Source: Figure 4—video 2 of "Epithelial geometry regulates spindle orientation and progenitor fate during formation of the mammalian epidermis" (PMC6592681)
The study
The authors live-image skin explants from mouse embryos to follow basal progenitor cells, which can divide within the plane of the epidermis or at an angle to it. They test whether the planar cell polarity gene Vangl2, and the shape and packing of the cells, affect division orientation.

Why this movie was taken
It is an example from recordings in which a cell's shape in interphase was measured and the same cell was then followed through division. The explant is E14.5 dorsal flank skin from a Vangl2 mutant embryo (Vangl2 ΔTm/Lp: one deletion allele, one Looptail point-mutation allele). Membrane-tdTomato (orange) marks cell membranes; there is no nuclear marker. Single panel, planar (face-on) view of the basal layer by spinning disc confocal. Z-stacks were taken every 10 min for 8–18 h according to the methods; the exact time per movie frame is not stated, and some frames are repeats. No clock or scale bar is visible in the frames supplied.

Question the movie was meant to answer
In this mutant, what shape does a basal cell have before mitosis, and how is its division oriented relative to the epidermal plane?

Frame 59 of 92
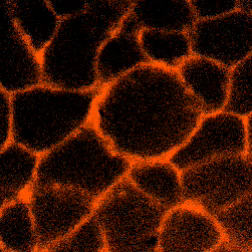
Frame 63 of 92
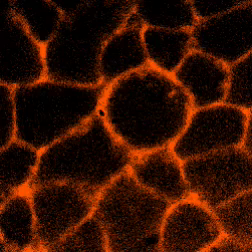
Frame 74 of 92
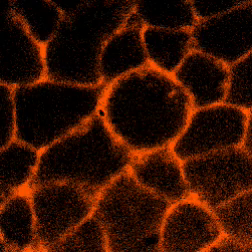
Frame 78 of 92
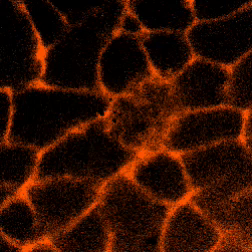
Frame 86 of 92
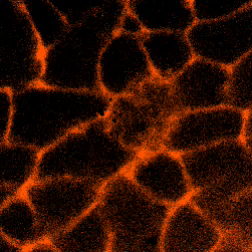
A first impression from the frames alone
A single crisp mitotic profile gives way in one time point to a diffuse membrane patch, suggesting out-of-plane division. Seen: a nearly circular outline (63-74) is replaced by a smaller, irregular patch filled with diffuse membrane-tdTomato (78-86), with no pair of side-by-side daughters, while most other junctions stay sharp. Known: membrane lying nearly parallel to the optical section looks diffuse. Inference: a tilted furrow or new daughter-daughter interface lies close to this plane, so the division is angled or perpendicular. Delamination, extrusion or loss of the cell from this level would look similar here, and only one real time point shows the patch.

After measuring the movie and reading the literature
Skin cell divides up-down, leaving a hazy patch
In the one cell filmed, a rounded skin cell seems to melt into a hazy patch, most likely because it has just split into an upper and a lower daughter and the image plane lies near the new wall between them, as the paper itself shows in side view and explains.

Limits first. This is one cell, at one time point after division, in one planar slice. The z-stack, later time points, a chromatin marker in this cell and a second membrane-labelled perpendicular division are not available, so I could not run those tests myself.

What is seen. A basal progenitor in Vangl2 mutant skin rounds up, and its sharp ring is then replaced by a smaller, hazy area of membrane label with no two daughters side by side. The file holds only six true time points, and the event is the single step between frames 77 and 78. Brightness inside the former cell rises from 8.8 to 64.0, while the rest of the field dims slightly, stays equally sharp and shifts by less than half a pixel. Drift, refocusing or display scaling therefore do not explain it (inference). The brightness change is not distinctive by itself: moving membranes give equal rises elsewhere, and evenly hazy spots exist at every time point.

What it means. The first reader proposed an angled or perpendicular division, with the new wall lying close to this plane, and warned that delamination could look alike. From the planar movie alone that warning is right. The single wild-type planar control behaves differently, with two adjacent profiles and a bright, sharp wall.

The source paper settles it for this cell. Figure 4H shows the same step, hazy patch included, and beneath it a side view with two bodies stacked one above the other and a weak membrane signal between them. The legends call it a perpendicular division by a cell 1.38 times taller than wide. The Discussion makes the first reader's point almost exactly: perpendicular divisions can look like delamination when the focal plane aligns with the cleavage plane, citing this movie. The height alone would not have proved it: 14 of 41 mutant divisions in the 1.0-1.5 bin were perpendicular and 21 oblique.

What remains. The daughters are slightly offset in Figure 4H; my rough reading of the asterisks is about 76 degrees, assuming a 10-micron scale bar, so a steep tilt cannot be excluded. That the haze is mainly the daughter-daughter membrane is inferred. The cause of the orientation is not tested here. The metaphase panel is stamped 20' but looks like the fourth time point, a small labelling question.

Verdict. Observation confirmed in one cell, interpretation supported by the authors' side view, and already shown and explained in the source. Nothing is left as new, so the score is low.

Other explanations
1) Steep oblique rather than 70-90 degree division (about 12%, still out-of-plane and within the first reader's wording): the asterisks in Fig 4H are offset; my by-eye reading is dx about 1.9 and dz about 7.8 micron, about 76 degrees, assuming a 10-micron scale bar and that asterisks mark cell centres, which is not given; one XZ slice cannot show tilt in y. No exact angle is printed for this cell in what I read. 2) Delamination or extrusion of an undivided cell (about 1%): would look alike in this plane, but Fig 4H XZ shows two bodies, and the authors report seeing no delamination, while saying they were not specifically seeking to quantify it. 3) Planar division out of focus (under 1%): the one wild-type planar case keeps two profiles and a bright wall (interface disk mean 38, 142, 117 at frames 90, 105, 120). 4) Focus shift or stage drift (under 1%): shift below 0.5 px, neighbours equally sharp. 5) Death or fragmentation (under 1%): a few dark specks lie at the left vertex, but one is visible from frame 18 and a similar one sits near x 150, y 240 in 5 of 6 time points; XZ shows two intact bodies.

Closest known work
Nearest: PMC6592681, the source (passages, figures and supplement opened): same cell, same time point, same explanation, same delamination caveat; nothing is left as new. PMC6959978 (passages opened): live membrane-tdTomato plus H2B-GFP imaging of E16.5 mouse epidermis, perpendicular and oblique divisions judged in Z views; differs in stage, genotype and focus on telophase correction. PMC8163813 (passages opened): time-lapse of early stratification arguing that delamination may contribute; the opposing view. PMC5033459 (search hit, not opened): three-dimensional division orientation in epidermis. Miroshnikova et al. 2018, cited in the source for the same confusion, was not found in the search and not opened.

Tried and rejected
Whole-field focus change, drift or brightening: rejected. 'Filled and even disk' detector for face-on membrane: non-specific, 6-12% of positions pass at all time points. Size of the local rise as a detector: non-specific, 0.1-4.2% of positions reach it in every transition. Watershed outline: usable at frames 10, 28, 58 and 74, poor at 43 and 90. Dark specks as a sign of death: not diagnostic. H:W 1.38 as independent proof of orientation: rejected, 14 of 41 mutant divisions in that bin were perpendicular. Second perpendicular membrane movie: none in the set. Pixel matching with Fig 4H: figure files not readable from the script, so the match is by eye.

